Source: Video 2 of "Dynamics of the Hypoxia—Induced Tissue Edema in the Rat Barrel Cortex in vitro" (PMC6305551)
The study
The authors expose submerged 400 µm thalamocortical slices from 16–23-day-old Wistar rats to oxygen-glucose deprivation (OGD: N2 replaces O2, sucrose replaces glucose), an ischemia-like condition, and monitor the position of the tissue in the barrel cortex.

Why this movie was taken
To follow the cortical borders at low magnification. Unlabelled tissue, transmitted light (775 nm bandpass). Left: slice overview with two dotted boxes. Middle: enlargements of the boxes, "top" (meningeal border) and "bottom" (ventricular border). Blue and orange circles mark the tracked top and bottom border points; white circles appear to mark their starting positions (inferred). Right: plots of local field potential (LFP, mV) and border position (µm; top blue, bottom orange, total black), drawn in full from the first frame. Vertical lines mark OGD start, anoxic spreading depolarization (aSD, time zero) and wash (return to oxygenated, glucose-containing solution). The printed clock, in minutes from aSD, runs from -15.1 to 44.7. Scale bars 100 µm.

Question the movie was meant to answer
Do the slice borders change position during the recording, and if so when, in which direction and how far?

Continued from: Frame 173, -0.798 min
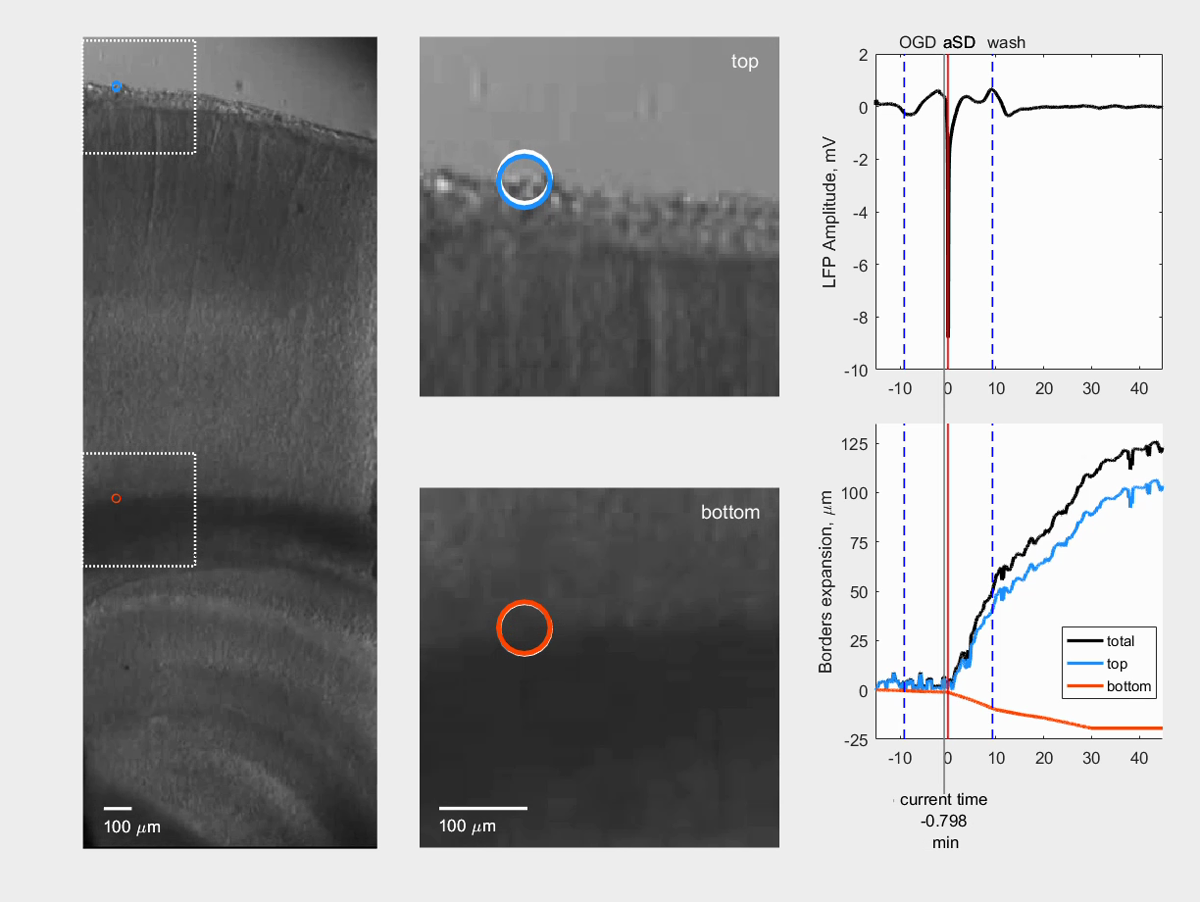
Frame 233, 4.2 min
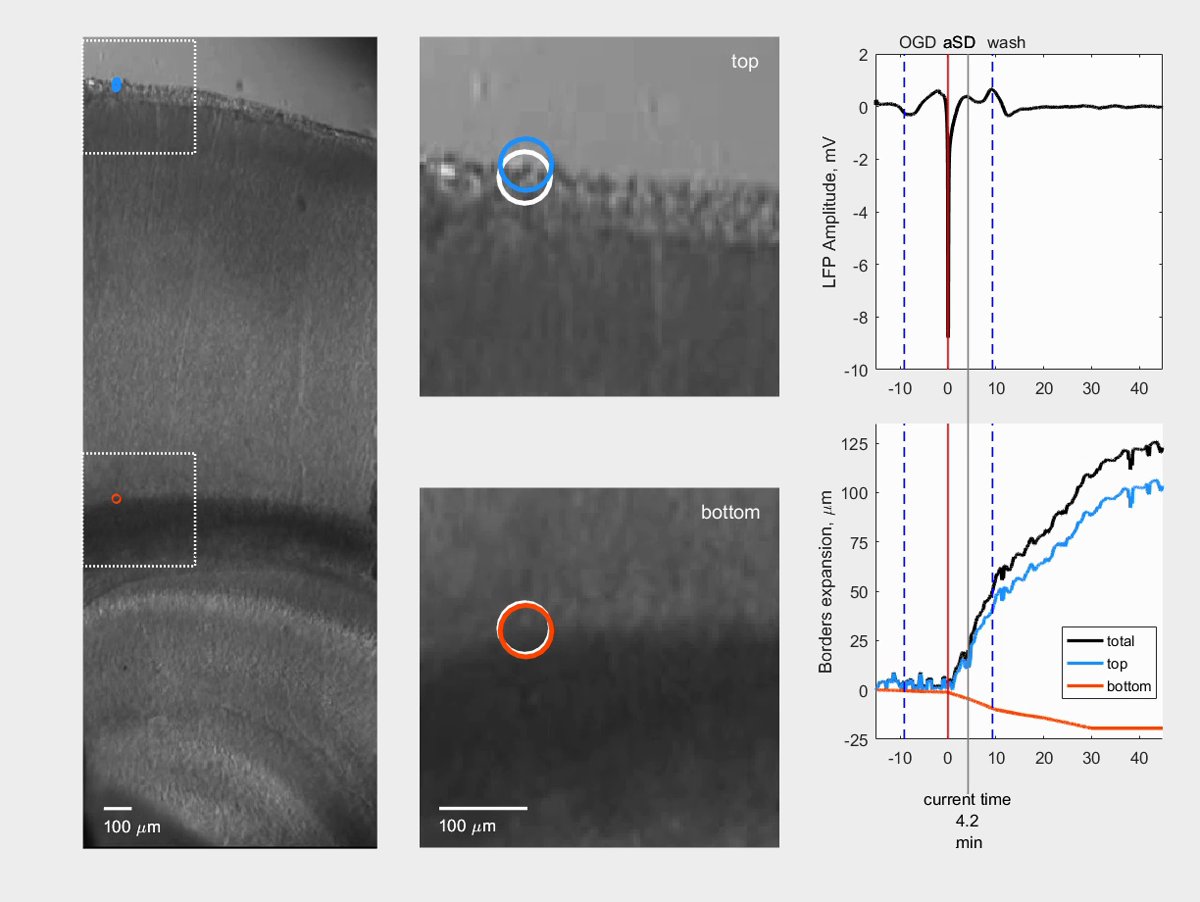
Anoxic spreading depolarization sweeps through the cortex, and the tissue then begins to swell. A front of increased light transmission enters from one lateral side near -0.3 min and a second from the other side by time zero. They lead at the depth of the granular layer, moving there at roughly 1.6–1.9 mm/min, meet by about 0.2 min and fill all layers by 0.4–0.6 min, but stop at the white matter. Such paired fronts led by L4, at 1.7 mm/min, are known from this cortex (PMC5736969). With the nearly -9 mV LFP drop, they fit neighbouring cells depolarizing in turn, probably through released K⁺ and glutamate; Na⁺, Cl⁻ and water entry would swell cells and raise transmission, here by about 30%. A separate, slower brightening starts in the probable hippocampus near 1 min and fills it by 4 min, probably its own depolarization.

The granular strip moves outward from about 1 min, reaching 15–18 µm by 4.2 min, while the ventricular side shifts by only a few micrometres the opposite way. The slab is probably gaining bath water. Radial streaks in the upper layers fade and transmission there falls back almost to its pre-OGD level, as dendritic beading can do elsewhere (PMC3137632).

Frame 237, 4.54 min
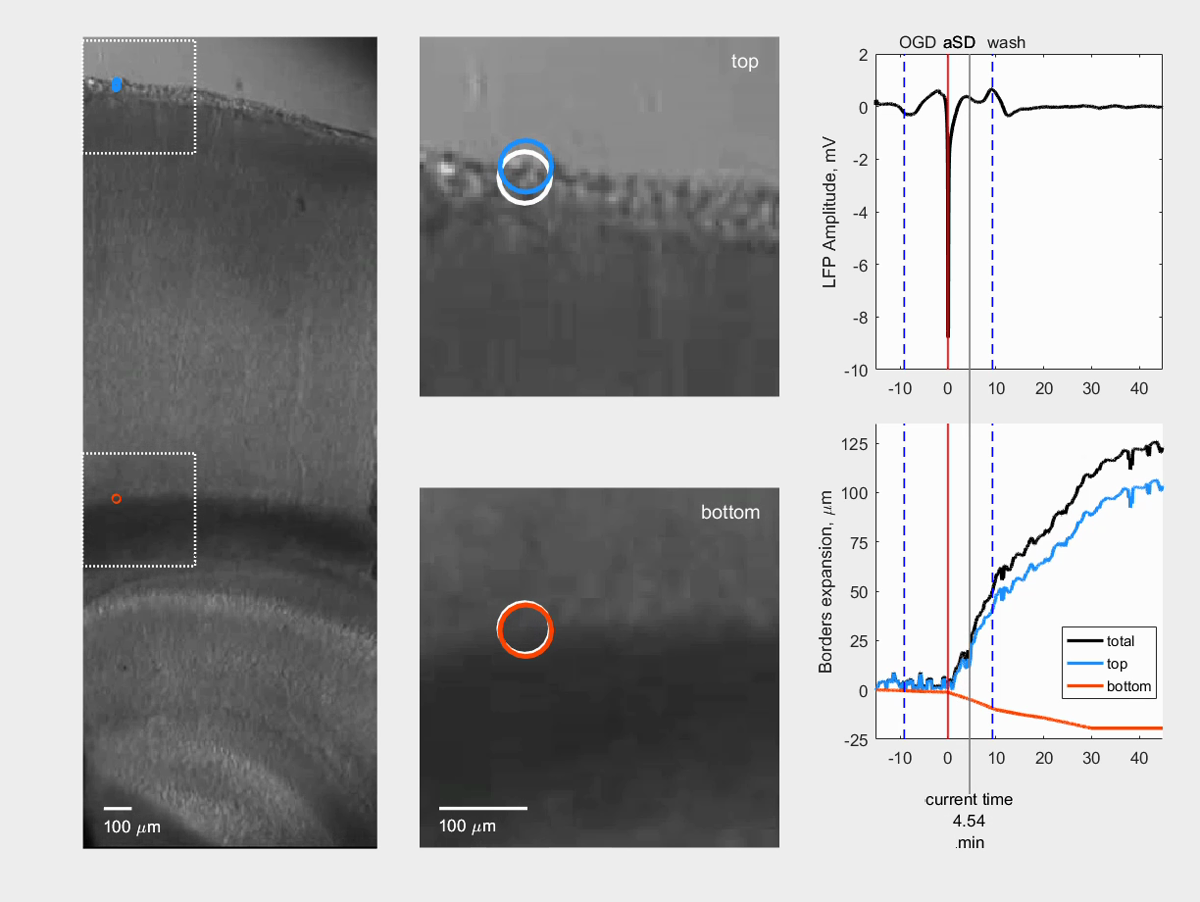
The cortex stays swollen and gains no more than about a micrometre of width over these 20 seconds, too short to show more. The meningeal point slips back by a few micrometres and remains some 12 µm outside its start, but the granular strip around it does not retreat, so the slip is tracking jitter and not cells shedding water. The ventricular side is still only a few micrometres displaced.

OGD continues for almost five more minutes, so ATP for Na⁺/K⁺ pumping is probably still too low for neurons and glia to extrude the salt they took up, and the water stays with it. The LFP remains a few tenths of a millivolt positive, showing that the sharp aSD wave has passed here but not whether cells have repolarized. Beyond a flicker shared with the bath, the middle and deep cortex still transmit over 20% more light than before OGD, while the upper layers are nearly back to their earlier level, so the optical response already differs between layers.

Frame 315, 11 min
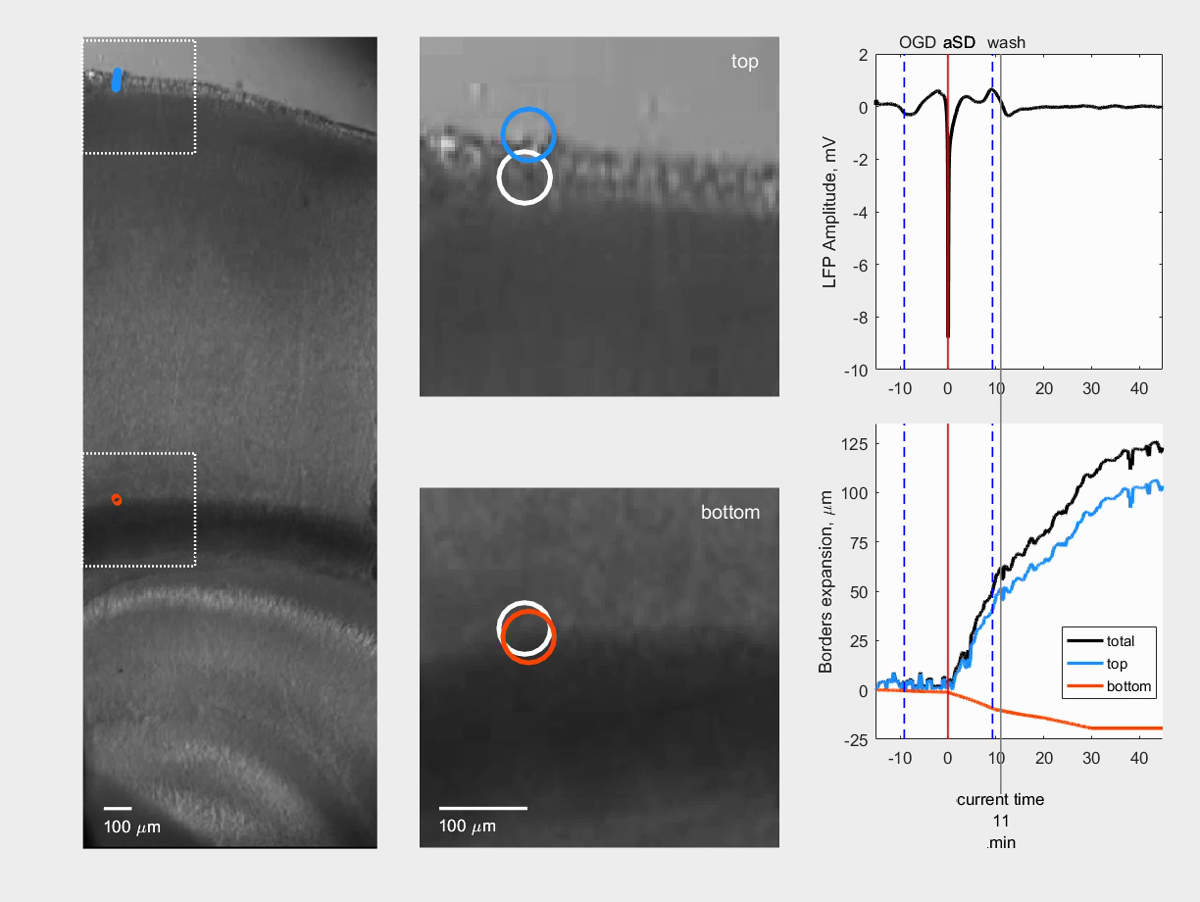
The cortex swells steadily and keeps swelling after oxygen and glucose return. The meningeal edge moves from about 12 µm outside its start to 25 µm by 5.5 min, 35 µm near 8 min and nearly 50 µm by 11 min, and the granular strip advances with it at about 4–5 µm/min. Tissue beside the white matter shifts some 8–9 µm the opposite way, so the cortex widens by nearly 60 µm, about 4%, rather than sliding. Outward movement fades with depth and reverses near the white matter, so the layers themselves are stretching. The meningeal side probably moves more because it faces open bath, while white matter and hippocampus brace the other.

Neurons and glia are probably still gaining Na⁺ and Cl⁻, with water following. Wash begins at about 9.3 min without visibly slowing the expansion. Fresh solution needs time to arrive, and damaged cells may not restore enough pumping; neither is measured.

Meanwhile the upper layers lose their radial streaks and fall below their pre-OGD transparency, as dendritic beading can do (PMC3137632), while deep cortex and hippocampus stay brighter. The LFP peaks near 0.6 mV at wash and then falls, possibly from solution exchange. Swelling thus far outlasts the brief aSD wave.

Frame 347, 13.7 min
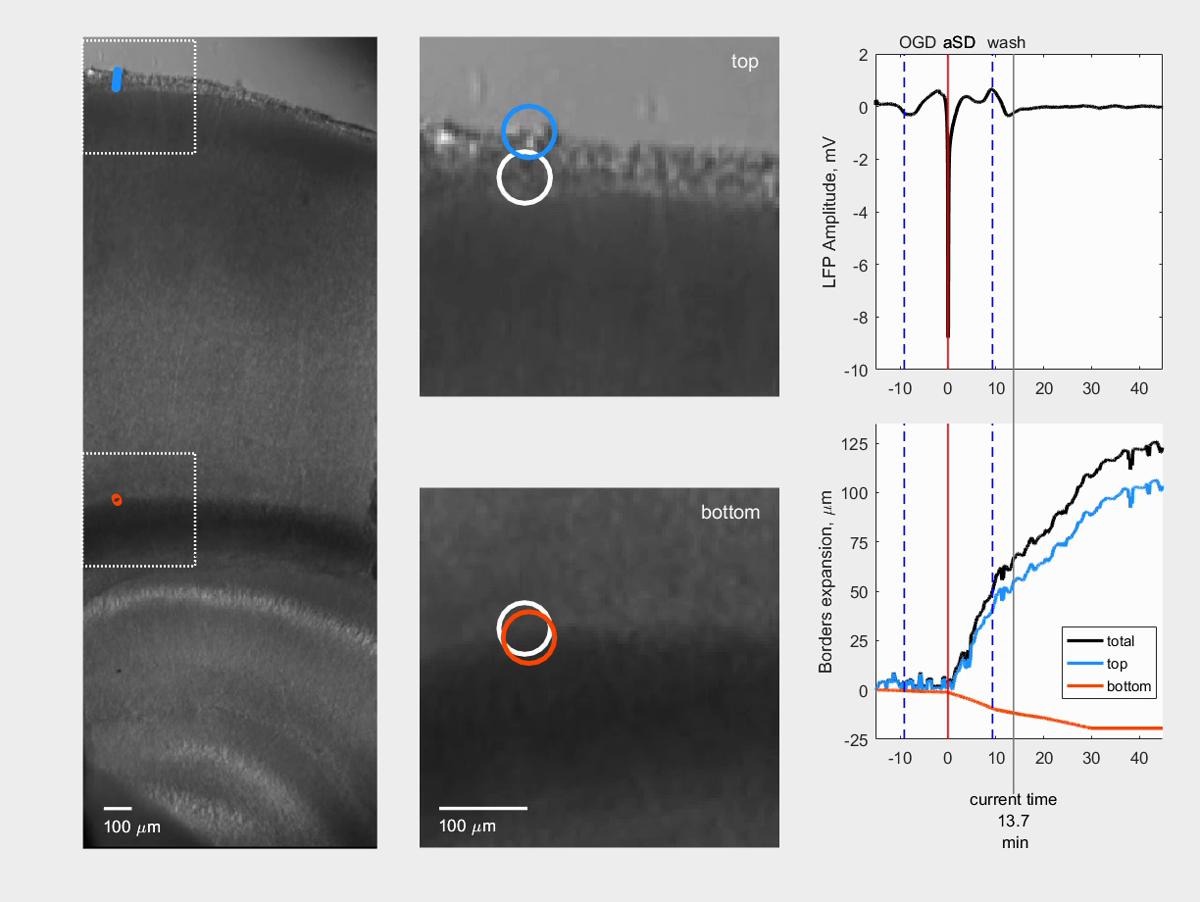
The cortex goes on swelling at roughly half its earlier pace, about 2–4.5 minutes after oxygen and glucose begin to return. The meningeal point steps back by some 5 µm near 11.4 min, recovers and ends roughly 52 µm outside its start, but the granular strip makes no such retreat and gains a steady 5–8 µm, or 2–3 µm/min against 4–5 before. Tissue beside the white matter creeps another micrometre or two the opposite way, so the cortex has not shrunk.

Restored ATP may be letting some neurons and glia pump out Na⁺, narrowing their net uptake of salt and water. Slower swelling could equally mean that ion gradients have run down or that the stretched tissue resists further expansion. Continued widening shows that any recovery has not yet reversed the water gain.

The LFP bottoms near -0.3 mV around 12.5 min and turns back toward zero. Renewed electrogenic pumping or solution exchange could contribute, but neither is measured. The upper layers darken further, to about a tenth below their pre-OGD transparency, and the middle layers lose the last of their post-aSD brightening, so light scattering is still increasing.

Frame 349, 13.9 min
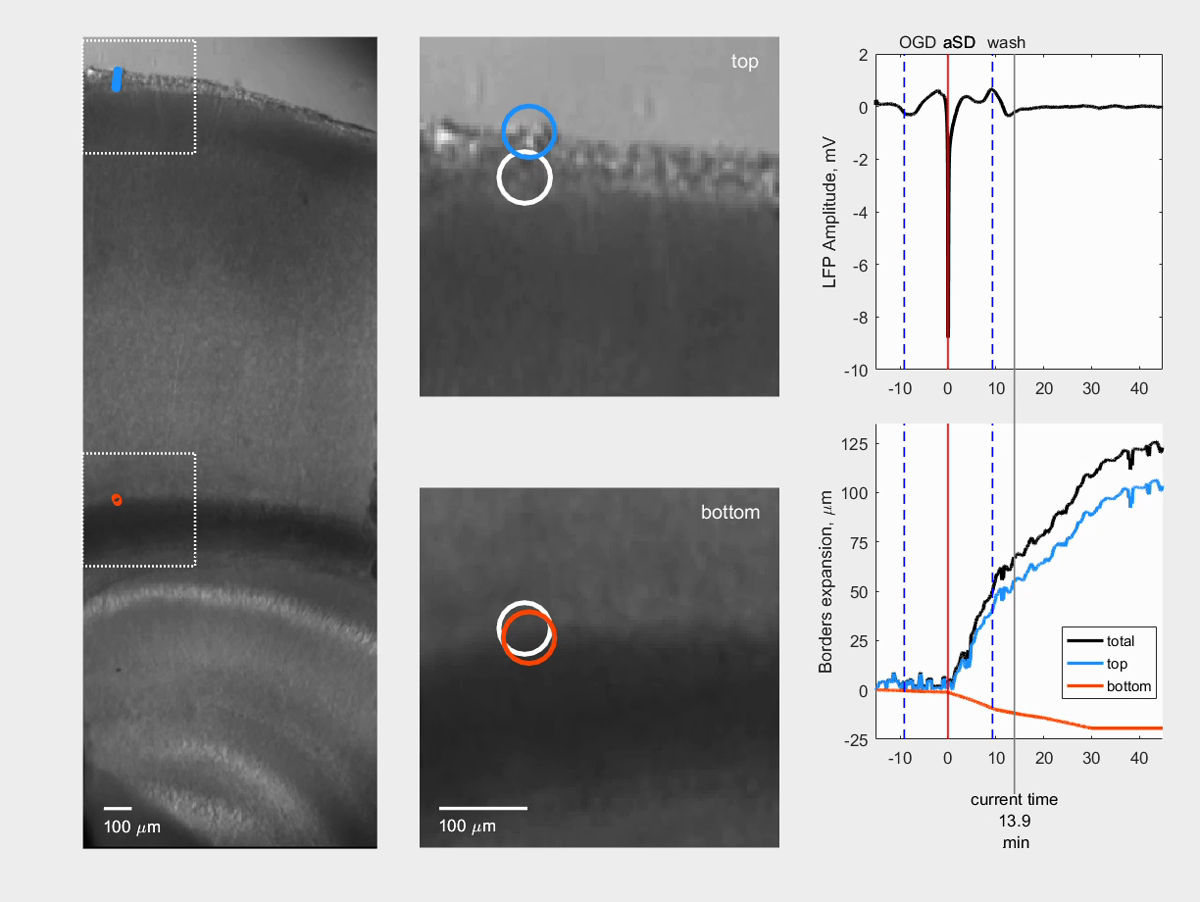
The cortex stays swollen, with no measurable change in width over these roughly 12 seconds, nearly five minutes into wash. The meningeal edge remains about 52 µm outside its starting position and the ventricular point about 11 µm the opposite way. Even the earlier rate of 4–5 µm/min would add only about a micrometre in this time, less than the tracking jitter, so the pause cannot show that swelling has stopped.

The absence of any retreat means that neurons and glia have not yet shed enough salt and water to shrink the slab, whether or not pumping is recovering. The LFP stays just below zero with no new negative wave, so there is no sign of a second mass depolarization here. The tissue looks slightly paler, but the bath pales with it, so this is not evidence of a further change in cellular light scattering; the upper layers remain comparatively dark.

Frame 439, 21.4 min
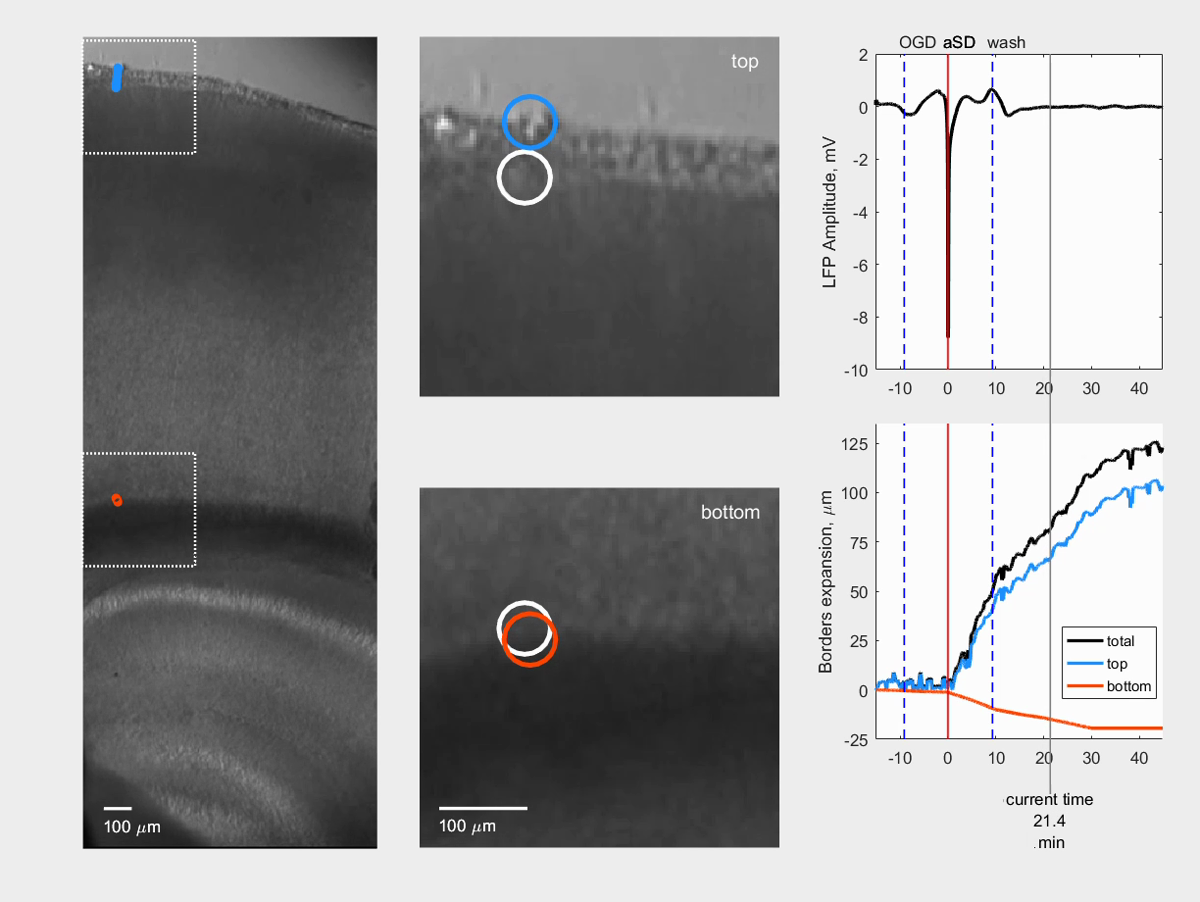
The cortex goes on swelling more than 12 minutes into wash, so returning oxygen and glucose has not reversed the water gain. The meningeal edge, with its granular strip, advances without sustained retreat, from about 52 to 64–67 µm outside its start. Tissue beside the white matter creeps roughly 3 µm the opposite way. The cortex is now about 80 µm wider, near 5%, gaining about 2 µm/min, less than half the rate seen around the start of wash.

The pace is declining smoothly rather than stopping, so ion gradients had not fully run down, nor had stretched tissue reached its limit, and slow solution delivery alone becomes a less likely explanation. Many neurons and glia are probably still taking in Na⁺ and Cl⁻ faster than damaged or underpowered pumps remove them, with water drawn osmotically from the bath.

The LFP lies flat near 0 mV, so no new mass depolarization drives this phase, though a flat trace does not prove that cells have repolarized. The upper layers are now nearly 20% less transparent than before OGD and the middle layers have fallen about 10% below, while deep cortex stays near its old level. That is consistent with structural change such as dendritic beading spreading in depth, though thickening could add scattering.

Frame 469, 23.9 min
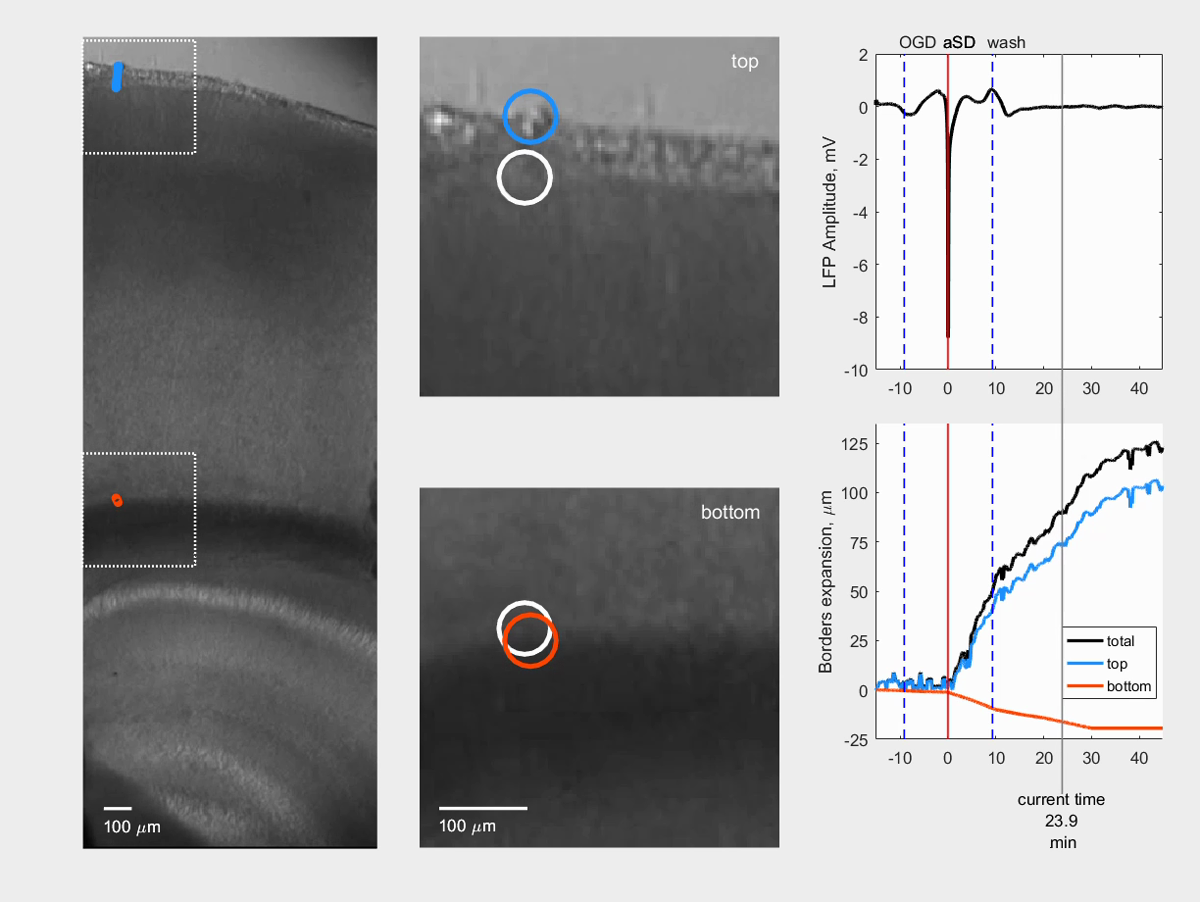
The cortex keeps taking up water nearly 15 minutes into wash, so renewed oxygen and glucose still have not restored volume control. The tracked meningeal point jumps about 7 µm, mostly before 22.5 min, then holds, but the granular strip around it gains only about 3 µm and does so evenly, so the jump and pause belong to the tracking. Tissue beside the white matter has barely moved further. Total widening is roughly 85–90 µm, nearly 6%, now growing by little more than 1 µm/min.

Cortical layers beneath the strip move outward with it, less so with depth, which favours cortex pushing it over meninges peeling away. Neurons and glia probably still hold excess Na⁺ and Cl⁻, perhaps because injured mitochondria limit pumping or membranes remain leaky. This low-magnification view cannot separate water inside cells from water held between them.

The LFP stays flat near 0 mV, so no new mass depolarization accompanies this gain, and the upper and middle layers remain darker than before OGD.

